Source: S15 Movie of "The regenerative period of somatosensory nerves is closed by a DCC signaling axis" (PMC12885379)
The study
The authors use a laser to cut the axons that run from dorsal root ganglia (DRG) into the spinal cord of living zebrafish larvae, and test how age, surrounding glia and signalling by the netrin receptor DCC, cAMP and Rac1 affect regrowth and function.

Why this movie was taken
It belongs to a test of sensory circuits after injury. This 5-day-old dcc+/– heterozygote had the central axons of eight consecutive DRG (#4–11) cut at 3 days, then 24 h in DMSO (vehicle only) and 24 h recovery. NeuroD:Gal4 drives the calcium sensor GCaMP6s in DRG and spinal neurons (greyscale, brighter when calcium rises). The larva is mounted on its side in thin agarose. The protocol adds 23°C water just before frame 8 (about 40 s), later removes it, and adds 4°C water just before frame 16 (about 80 s). Single panel; 24 frames, 5 s apart, clock 5–120 s. Scale bar 10 µm. A red open circle marks the DRG.

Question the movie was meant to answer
How do DRG and spinal neurons respond to cold water after this injury, and how do their responses compare in time?

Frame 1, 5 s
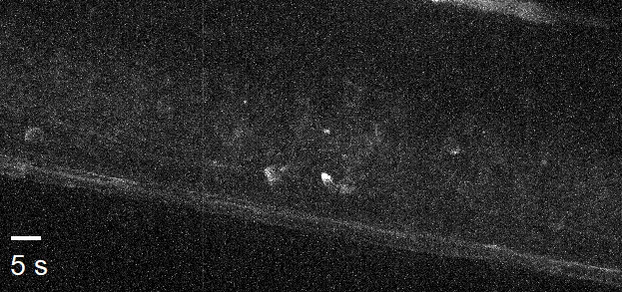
The system is the first stage of body sensation: a DRG neuron beside the spinal cord sends one axon branch to the skin and a central branch through the dorsal root entry zone to spinal neurons. Normally, cold at the skin depolarises the peripheral ending, spikes travel inward, calcium enters through voltage-gated channels, and transmitter release recruits spinal partners. Here the central branches of eight neighbouring ganglia were cut two days ago. The peripheral side may still detect cold, so the test is whether that signal reaches the cord. A DRG response without a spinal one would suggest a broken link, although spinal neurons could also be driven by uncut ganglia, Rohon-Beard cells or descending input.

At 5 s, before any water is added, the network looks mostly quiet: GCaMP6s is faint through most of the tissue, with only a few small cells or cell fragments standing out, the brightest with a short process-like tail. One frame cannot say whether these hold high calcium, express more sensor or are damaged, so they serve as a baseline. The DRG marker is not visible here, so I cannot yet assign cells to ganglion or cord. The streaked band along one edge is probably an axon tract or tissue boundary.

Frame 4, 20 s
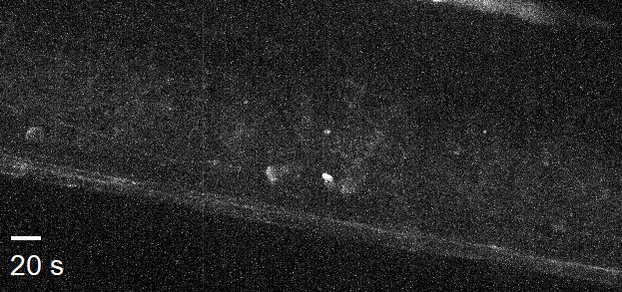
The sensory network stays at rest through 20 s, still before any water is added: no cell shows a clear calcium rise, and the streaked band along the edge flickers without a lasting change. Nothing suggests that injury two days ago has left these neurons firing in large bursts, though GCaMP6s sampled every 5 s would miss single spikes.

The brightest cell body or fragment holds its signal throughout. A burst-evoked GCaMP6s signal normally decays within seconds, so this steadiness favours heavy sensor expression, chronically raised calcium or a damaged cell over a passing response. By contrast, one round cell near the end of the tissue is brighter at its rim than its centre, as expected when GCaMP6s is kept out of the nucleus, and it looks like a resting neuron.

A second, fainter round cell farther along the tissue shows part of its rim at 5 and 10 s, then fades to about a third of that signal by 15 s. This is well above noise and could be the tail of a spontaneous transient, but a slight focus shift could do the same.

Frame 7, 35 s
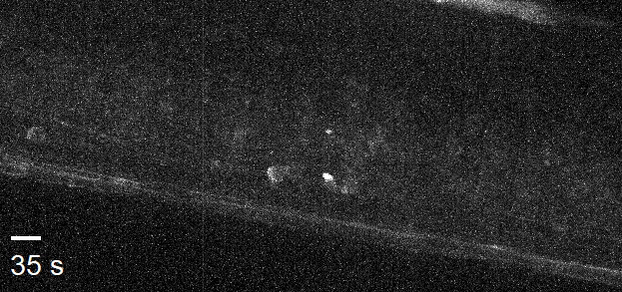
The sensory network is still at rest at 35 s, the last frame before the 23°C water arrives, so these seven frames form its full unstimulated baseline. No cell body or stretch of the streaked band shows a rise that outlasts frame-to-frame flicker, and no neighbouring cells brighten together, as they might if spontaneous input were driving the cord.

The brightest body and the small spot above it have now held their signal for half a minute. That further weakens the idea of a passing calcium transient, though it cannot separate heavy sensor expression from a chronically calcium-loaded or damaged cell. The round cell beside the brightest one also keeps a steady, low signal, so nothing suggests that it fires. The fainter round cell that dimmed by 15 s stays dim.

The coming 23°C water should test whether fluid movement or mild temperature change alone excites these neurons.

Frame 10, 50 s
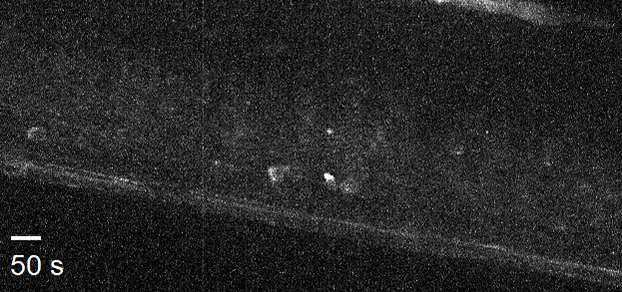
The sensory network stays largely silent through the first 10 s or so after the 23°C water is added, with no shared calcium rise among the visible cells or along the streaked band. Touch-sensitive endings can fire when fluid moves the skin, so this is the control for the mechanical part of the stimulus. Here, neither the added water nor any mild temperature change evokes a large response, though the agarose probably damps flow and GCaMP6s would miss sparse spikes. In younger uninjured larvae, about 7% of DRG neurons fired to 23°C water and 96% to 4°C water (PMC9207214), so silence here is expected even in an intact circuit.

The fainter round cell farther along the tissue is the possible exception: it is dim at 35 and 40 s, brightens at 45 s and begins to fade by 50 s. The change is clearly above noise, but it only reaches the level this cell already had at 5 s, before any water. A spontaneous transient or a focus shift therefore explains it as well as a response to water. The other round cell keeps its resting rim pattern.

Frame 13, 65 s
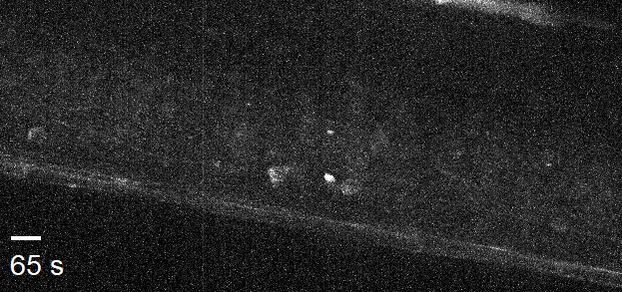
The sensory network remains near rest at 65 s, about 25 s after the 23°C water arrived: no group of cells brightens together, and the streaked band shows no lasting rise. Late, slowly building activity in response to the mild water therefore looks unlikely, at least at a size GCaMP6s can show here. This silence does not yet tell us whether the cut ganglia have regained a working link to the cord, because a connected circuit could also stay quiet without a strong stimulus.

The faint round cell that brightened at 45 s fades through 55 s and is back at its dim level by 60 s, with only a weak hint of its rim at 65 s. A fall over some 15 s would suit a small calcium transient decaying, but slow movement through focus could produce the same course. The faint tail of the brightest body dims a little while the body itself stays bright, which is more like slight tissue movement than firing. The body's persistence still argues against a stimulus-evoked transient.

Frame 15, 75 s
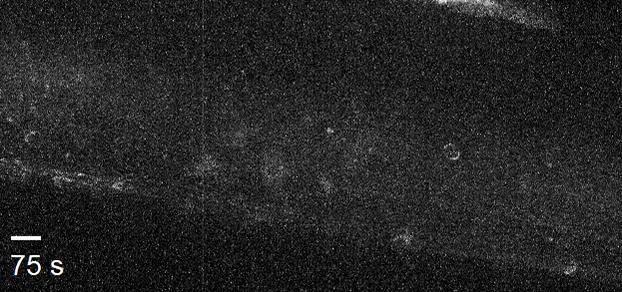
The sensory network has probably not changed its activity here; the larva itself has moved, so a different layer of cells is in view. At 70 s the neurons look as they did at 65 s. By 75 s, still before the 4°C water, the brightest body has almost vanished, much of the streaked band is gone and new cells appear. Calcium decay could dim one cell, but it would not remove most of a band while revealing resting-looking neurons elsewhere. Removal of the 23°C water probably shifted the tissue through focus.

The faint round cell that flickered earlier now shows a nearly complete thin rim and dark centre, the resting pattern of sensor kept out of the nucleus. Its clearer outline in this layer makes focus a likelier cause of its earlier flicker, though it does not rule out calcium. Two fainter cells or fragments near the tissue edge could be active, but they have no baseline in this plane. The band fades where the tissue edge remains, which favours a thin fibre layer over the edge itself. Cold responses should be judged against 75 s, although this gives only one frame in this plane, and against the earlier baseline wherever the tissue returns to its old layer.

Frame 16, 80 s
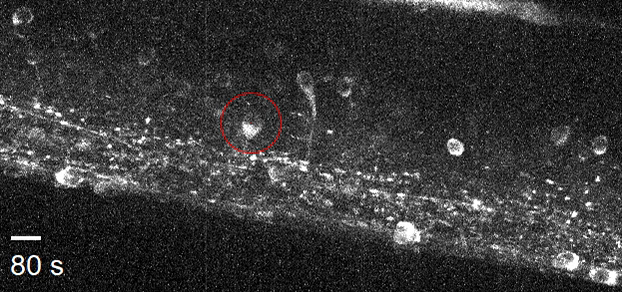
Cold now drives a broad calcium rise through the sensory network, within one 5 s frame of the 4°C water arriving. The marked DRG neuron, undetectable at its site before, is bright, and so are round cell bodies along the tissue edge and many bead-like spots on the long fibre tracts, probably calcium in axons and their boutons. Focus has shifted again, but several steady cells and spots of the early baseline are back at their old brightness, so the layer in view is close to one in which none of these responders showed. That makes real calcium entry the main cause, although the brightest baseline body is still dim and some cells, including one sending a thin process toward the tracts, may partly have come into view. The rimmed round neuron seen at 75 s, isolated from the others, and an edge cell brighten strongly almost in place. The 23°C water evoked nothing like this, so cold is a likelier trigger than flow.

Ganglion and putative spinal cells appear active in the same frame, so any relay delay is shorter than the sampling can show. This fits a working link across the cut, but uncut ganglia, Rohon-Beard cells or direct cooling of the cord could also explain it.

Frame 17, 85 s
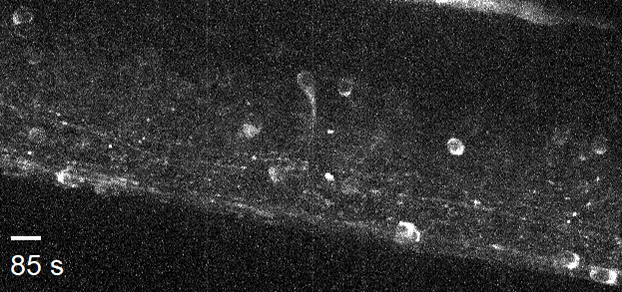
The cold response is already subsiding 5 s after it appeared, so it looks like a brief burst of firing rather than sustained discharge. Calcium falls furthest in the fibre tracts, which lose more than half of their rise, and most of the bead-like spots seen at 80 s are gone or faint. The cell bodies stay almost in place, which favours real decay, though a slight focus change could hide some thin fibres. Small axons and boutons, with much membrane for little volume, probably clear calcium faster than cell bodies do.

The DRG neuron and the largest edge cell each lose about a third of their rise. The decline is not uniform: the isolated round neuron barely dims, although its brightest parts are clipped and could hide some decay, and a round cell near the one with the thin process does not dim at all. The putative spinal cells thus differ among themselves, and none clearly starts after the ganglion. Continued cold may no longer excite the endings strongly, through adaptation or spike block.

A compact spot between the DRG and the edge becomes brighter and clearer against this trend. It lies where the steady bright body of the baseline was, so it is probably that body returning to focus as the larva settles.

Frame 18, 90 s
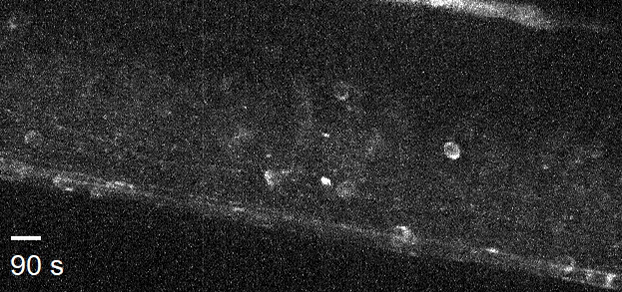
Calcium keeps falling 10 s after the cold response appeared, and much of the network is near rest. The marked DRG neuron has almost lost its signal, the edge cells keep about a quarter of their rise, and nearly all the remaining bead-like spots on the fibre tracts are gone. The isolated round neuron still holds about two thirds of its rise, perhaps because it fired longer or clears calcium more slowly. The cells therefore rose in one frame but recover at different speeds, with the ganglion neuron ahead of this longest-lasting cell.

Focus accounts for part of the loss, because the larva has shifted sideways by a micrometre or two: the cell with the thin process blurs to a haze, and the DRG neuron could have left the focal plane in the same way. But the steady bright body, the small spot above it and the round cell beside it are now clear, at about the brightness they had before the stimulus. A general loss of focus cannot then explain why so many responders dim, so most of the fall is probably calcium leaving the cytoplasm.

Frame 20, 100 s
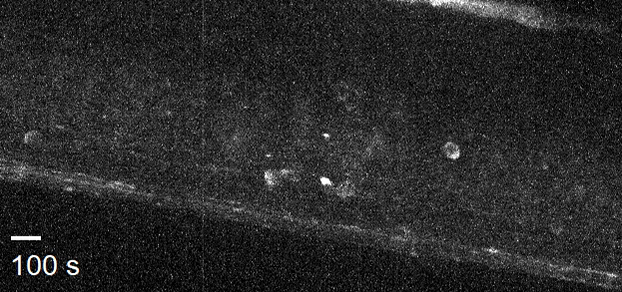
The cold response is over in most of the network 20 s after it appeared, and no second burst follows. The isolated round neuron is the exception: it stays in place and in focus, with its darker centre visible again inside a still bright rim, and it holds about half of its rise. Its signal lasts longer than that of the other cells, probably because it fired more spikes or cleared calcium more slowly, perhaps slowed by the cold itself.

The edge cells fade stepwise through 95 s and are almost lost by 100 s, leaving mainly streaked fibres. Calcium decay probably contributes most, because the steady bright body, the spot above it and the round cell beside it hold their brightness over the same frames. The streaked band again resembles the early baseline, so the larva has settled close to its old layer, and some edge cells may also have slipped out of view. Around the DRG, remaining cells are too faint to follow any further. The lack of renewed firing fits adaptation, but the bath may also be warming.

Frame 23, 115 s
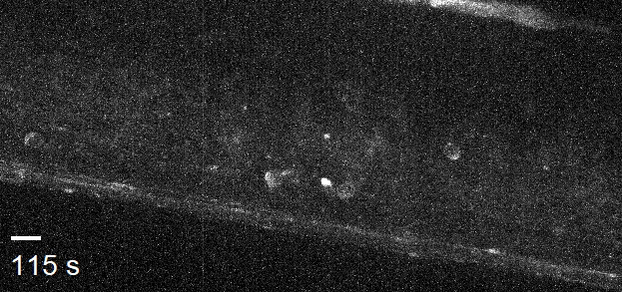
By 115 s, about 35 s after the cold response appeared, all but one of the visible responders are near rest, with no second burst while any residual cold persists. The isolated round neuron is the last to recover. It still holds about half of its rise at 105 s, then dims in place through 110 and 115 s to an uneven rim around a darker centre, with between a quarter and a third of its rise left. Its neighbours, including the steady bright body and the round cell beside it, keep their shapes, so general focus loss is unlikely to explain the fall.

GCaMP6s usually decays within seconds of a burst, so so long a tail suggests continued low-rate firing or calcium pumps slowed by the cold, which these frames cannot separate. The faint rims near the DRG are close to the noise, and the fibres along the edge show no lasting change, so nothing more can be said about ganglion and cord recovery here.

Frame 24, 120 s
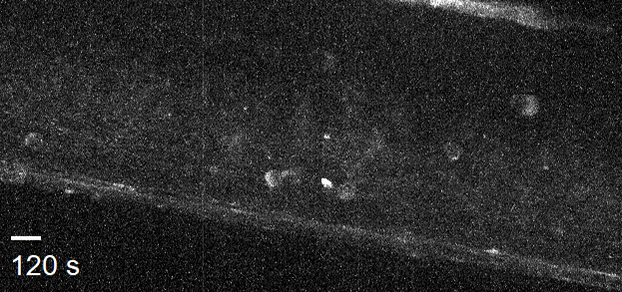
One deep neuron, or at most two, probably fires late and alone, about 40 s after the cold response began, while the rest of the network stays near rest. A round cell far from the tissue edge, invisible at 115 s and in every earlier frame, now glows across much of its body, and a fainter blur appears in another deep spot. The steady bright body and its neighbours barely change, so real calcium entry is likelier than focus, but this is the last frame and no decay can confirm it. Spontaneous input or rewarming could drive such a cell; nothing shows it is a cold relay.

The isolated round neuron fades further in place, to roughly a sixth of its rise, so it too is nearing rest.

Overall, cold evoked one brief, shared calcium rise that 23°C water did not, with recovery that differed between cells. With 5 s sampling, ganglion and putative spinal cells rose together, consistent with a working link after injury but not proof of one.

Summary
In this circuit, DRG neurons detect cold at the skin and carry spikes into the cord through central axons, where transmitter release recruits spinal neurons. GCaMP6s reports firing indirectly, as calcium entry.

Two days after eight ganglia were cut, the network was quiet from 5 to 35 s. The 23°C water (about 40 s) evoked no shared rise, so mild fluid movement was a weak stimulus. Tissue shifted through focus at 75 s, probably as that water was removed.

At 80 s, with the 4°C water, calcium signal was high in the DRG neuron, putative spinal cells and bead-like spots along fibre tracts. The tracts lost more than half of their rise by 85 s. By 90 s the DRG neuron had almost lost its signal and the edge cells kept about a quarter of theirs; most cells had faded by 100 s, partly through focus. One isolated neuron declined over about 40 s, nearly in place. The short response suggests a brief burst, ended perhaps by adaptation, spike block or bath rewarming. One deep cell brightened alone at 120 s.

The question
The movie answers partly. Cold evoked a broad calcium response, and DRG and putative spinal neurons brightened in the same frame (80 s, against 75 s). The 50 s frame shows no comparable response to 23°C water. Any delay between ganglion and cord is therefore below the 5 s sampling, and their order is unknown. This sampling can show a longer delay: in the paper's movie of an injured, vehicle-treated larva without the dcc mutation (S14), the marked spinal neurons respond only after the first cold frame, whereas its uninjured larva (S13) responds together, as here. Recovery differs between cells: most dim from 85 s, but the isolated neuron outlasts the DRG neuron. A small tissue shift by 90 s makes the DRG's exact decay uncertain.

The timing fits a working central link in this heterozygote, but does not prove one: uncut ganglia, Rohon-Beard cells or direct cooling could drive the cord. Earlier work gives the link some weight, since after eight consecutive root injuries the number of cold-activated spinal cells rose with the number of regenerated DRG axons (PMC6996490). Focus may add some apparent responders, though steady baseline cells kept their brightness at 80 s, so most of the rise is real. One larva per condition cannot show what the heterozygous mutation causes.

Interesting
1. The isolated neuron outlasts the tracts (85–120 s). It could fire longer or clear calcium slowly in the cold. Slow decay is not peculiar to it or to injury: in the uninjured larva (S13), the DRG and many spinal cells still glow 40 s after cold, so the quick return of this DRG may be the unusual part. I am fairly confident of the slow decay, not its cause. Voltage imaging or patch recording with bath thermometry would separate these.

2. The weak signal at 5–10 s and again at 45–50 s lies where this neuron later responds, so it is probably the same cell. The second rise is above noise but no larger than the first, before any water, so it is no evidence of a response to 23°C. Spontaneous activity or focus could explain both. Repeated 23°C trials with fast volumetric imaging and a second, calcium-insensitive label would test it.

3. A deep cell brightens alone at 120 s, about 40 s after cold. It could reflect spontaneous activity, rewarming or delayed circuit output. I am moderately confident of a calcium rise, but it has only one frame. Longer recordings with controlled rewarming and no-stimulus trials would show whether it is linked to temperature.

